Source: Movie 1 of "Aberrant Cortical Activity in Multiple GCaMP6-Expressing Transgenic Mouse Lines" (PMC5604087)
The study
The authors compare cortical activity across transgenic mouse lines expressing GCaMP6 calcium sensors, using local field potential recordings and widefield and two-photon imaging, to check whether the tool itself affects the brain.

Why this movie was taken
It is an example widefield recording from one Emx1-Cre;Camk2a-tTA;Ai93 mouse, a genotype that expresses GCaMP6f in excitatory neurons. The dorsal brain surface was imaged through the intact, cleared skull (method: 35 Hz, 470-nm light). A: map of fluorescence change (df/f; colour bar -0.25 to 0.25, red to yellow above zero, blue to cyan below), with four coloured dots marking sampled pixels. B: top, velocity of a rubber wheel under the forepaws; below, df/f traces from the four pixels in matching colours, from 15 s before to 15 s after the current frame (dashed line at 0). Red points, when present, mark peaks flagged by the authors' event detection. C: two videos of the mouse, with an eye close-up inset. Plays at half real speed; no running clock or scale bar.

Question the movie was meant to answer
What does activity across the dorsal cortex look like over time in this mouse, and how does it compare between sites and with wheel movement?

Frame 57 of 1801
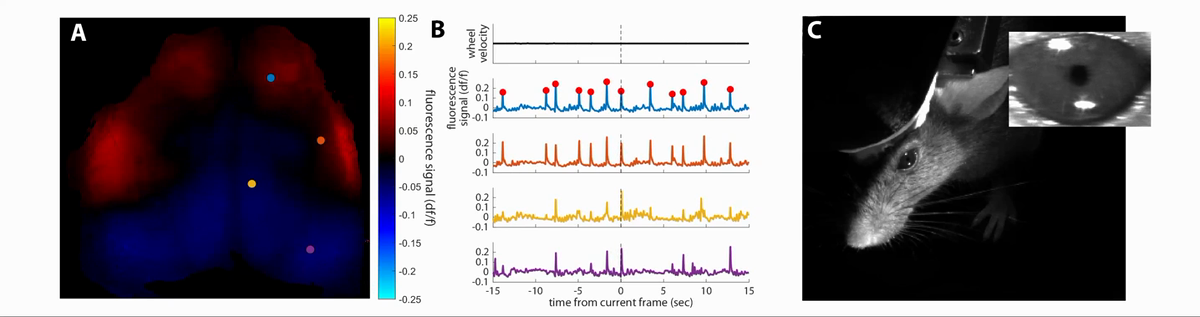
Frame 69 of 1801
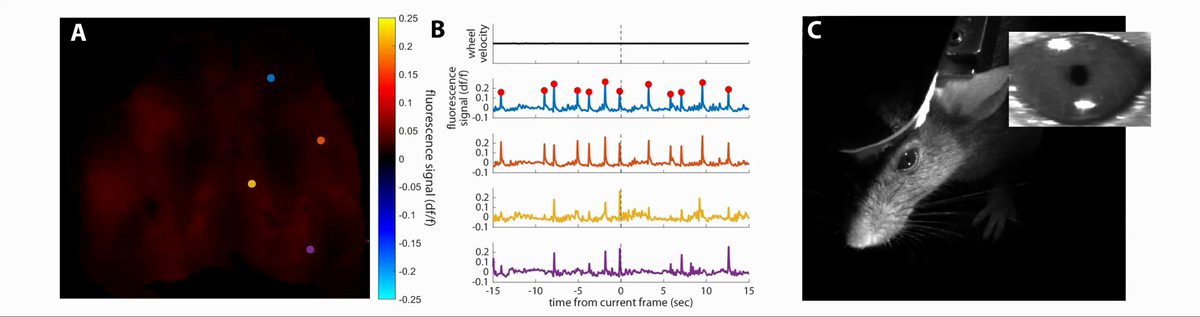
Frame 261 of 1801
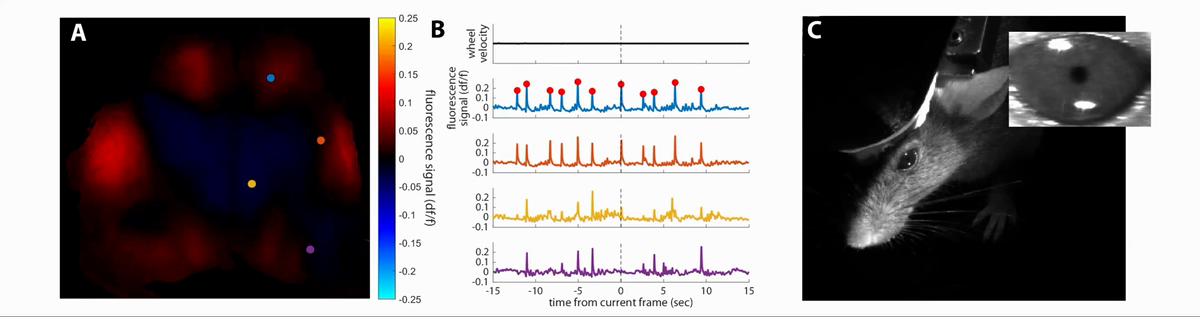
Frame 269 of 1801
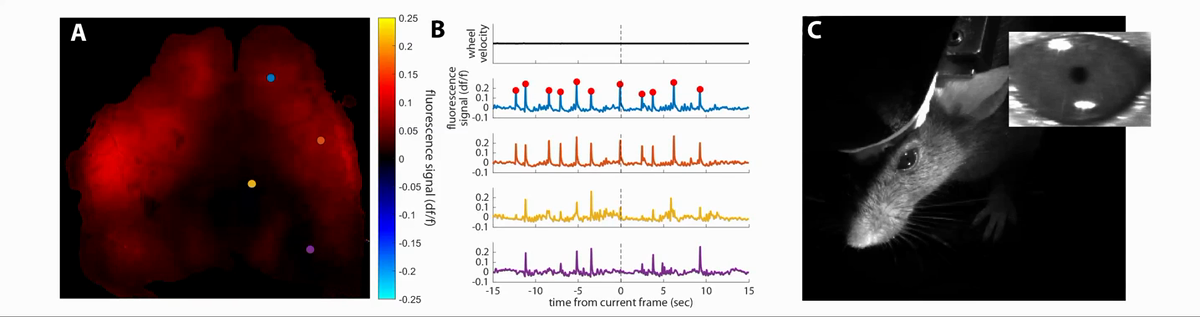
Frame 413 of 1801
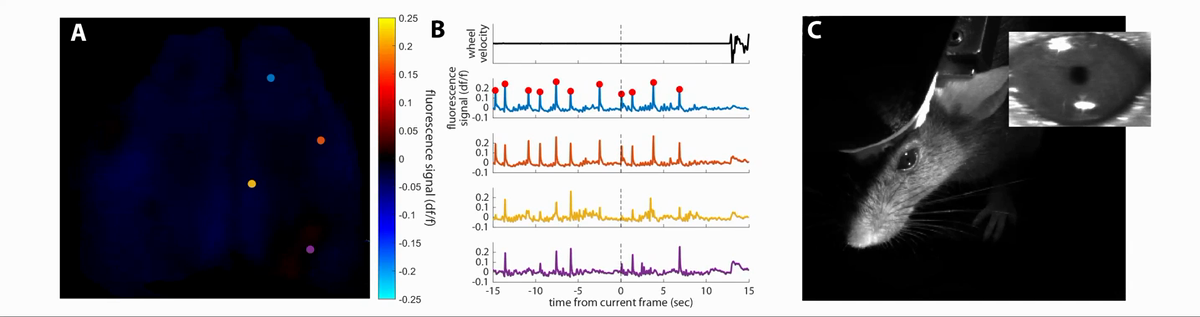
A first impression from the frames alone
Every frontal-lateral discharge is paired with one brief forward whisker sweep, usually just after cortical onset. Seen: all six discharges come with a forward whisker sweep within about 0.13 s, while the wheel is still. In five the whiskers are at rest or nearly so at cortical onset; the fifth falls within movement left over from the midline event. Sweeps also occur without discharges. Established: stimulating mouse motor cortex can protract the whiskers within tens of milliseconds. Inference: the discharge may drive the twitch, making it a mild interictal-like event with a motor output, but a shared thalamic or brainstem drive would look similar. The background mentions wheel movement only, so scoring the wheel alone would miss this behavioural correlate.

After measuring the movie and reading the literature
Brain spikes come with a small whisker flick
In two short clips of mice engineered to make a calcium sensor, 11 of 12 brief seizure-like bursts in the cortex, of a kind described as having no obvious outward sign, came with a quick forward flick of the whiskers within about a tenth of a second; whether the burst causes the flick was not tested.

What could not be tested comes first. Cause cannot be settled from these clips: sampling is 67 ms, the synchrony of face and brain cameras is not known, and nothing was silenced. The claim kept is a pairing: 11 of 12 cortical discharges in two clips of Emx1-Cre;Camk2a-tTA;Ai93 mice have a forward whisker sweep within 67-133 ms.

The first reader's observation in Movie 1 holds. Six discharges (onsets 57, 261, 417, 493, 641, 821) are followed by a forward deflection one or two kept frames later, in 6 of 6, visible by eye. The snout moves too, the paw hardly, and the wheel is still. Movie 2 repeats it in 5 of 6. Together that is 11 of 12 against about 1.7 expected, joint shift-test P about 2e-5, with the window picked after looking. Movie 3, without discharges, still shows sweeps.

Several results go against a simple "discharge drives twitch". In Movie 2 one sweep precedes its discharge (1021) and one starts in the same sample (209); in Movie 1 one falls in leftover movement (641). So only 9 of 12 have the forward measure quiet at and just before onset. Eight of 14 forward bouts in Movie 1 have no frontal-lateral discharge, so sweeps do not predict discharges. The weakest discharge has the largest sweep. Outside discharges, cortical and whisker signals correlate near zero lag without a cortical lead.

My reading, inferred at about 55%, is that discharges invading motor cortex push the whiskers forward. Optogenetic drive of frontal or posterior-midline cortex in awake mice protracts both whisker sets from 40-60 ms, which also fits the sweep with the midline event at 621. A shared subcortical drive (about 25%) is not excluded. An arousal twitch is less likely, as the pupil shows no consistent change.

The paper says the events have "no obvious behavioral manifestations". Its text does not mention whiskers or twitches, and Figures 1, 2, 3, 5 and 6 plot no movement; Figure 4, histology by its legend, was not opened. Jerks with epileptiform spikes are a known kind of event, and interictal events with pupil and running correlates are published for mouse visual cortex. What is left as new is the near one-to-one whisker sweep in this sensor line. It rests on 12 events in two clips, possibly two animals, and needs fast synchronised video with facial EMG over hundreds of events.

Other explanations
Shared subcortical drive to discharge and whiskers: about 25%. For: sweeps without discharges, no dose relation, coupling outside discharges near zero lag, Movie 2 1021. Against: no excess of movement before onset (2 of 12, P 0.7). Not excluded.
Arousal twitch or startle: about 10%. Normal mice make spontaneous whisker twitches with pupil dilation peaking about 0.5 s later (PMC13326863). Against: no consistent dilation, but small dilations could be missed (two Movie 1 events rise by 7-11%, one Movie 2 event by 12%).
Sweep or its sensory feedback triggers the discharge: about 5%. For: Movie 2 1021. Against: quiet at and before onset in 9 of 12.
Coincidence in mice that sweep often: about 2%; joint P about 2e-5 to 7e-5, post hoc.
Artefact: about 2%. Whiskers change position in sharp frames; the head plate has a different time course.
The figures are rough judgements; the remaining 1% is unassigned.

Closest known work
Nearest opened: PMC5604087, same events and same movies, no whisker movement reported. What is left as new: the discharge-locked whisker sweep, 11 of 12 in two clips.
PMC5798595 (opened, passages): optogenetic stimulation of frontal and posterior-midline cortex gives bilateral whisker protraction from 40-60 ms; wS1 gives contralateral retraction at 20-40 ms. Same motor effect and delay; imposed, not spontaneous.
PMC5550430 (opened, passages): picrotoxin interictal events in mouse V1 with widefield imaging; smaller pupil and briefer running correlates than seizures. Differs: visual cortex, drug-induced, no whisker measure in the passages read.
PMC13326863 (opened, passages): spontaneous whisker twitches with body twitch and pupil dilation; no epileptiform events.
PMC11523692 (abstract only): human cortical-subcortical myoclonus, spike-wave discharges correlating with jerks; the general kind.

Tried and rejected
Plain motion energy works in Movie 1 but is too noisy in Movie 2; replaced by the forward-angle measure. The shift tracker jumps (about 28 deg at 373 and 621) by locking onto the next whisker; not used for amplitude there. Ear motion as a wider jerk: rejected, same as head plate. Pupil-linked arousal: no consistent change, with no null run for Movie 2; a first attempt was cut off by the output limit. Eight searches found no report of whisker twitches with these events; they cover titles and abstracts of open papers only. Not run, because the calls were used up: a wheel measurement in Movie 2, and Figure 4.

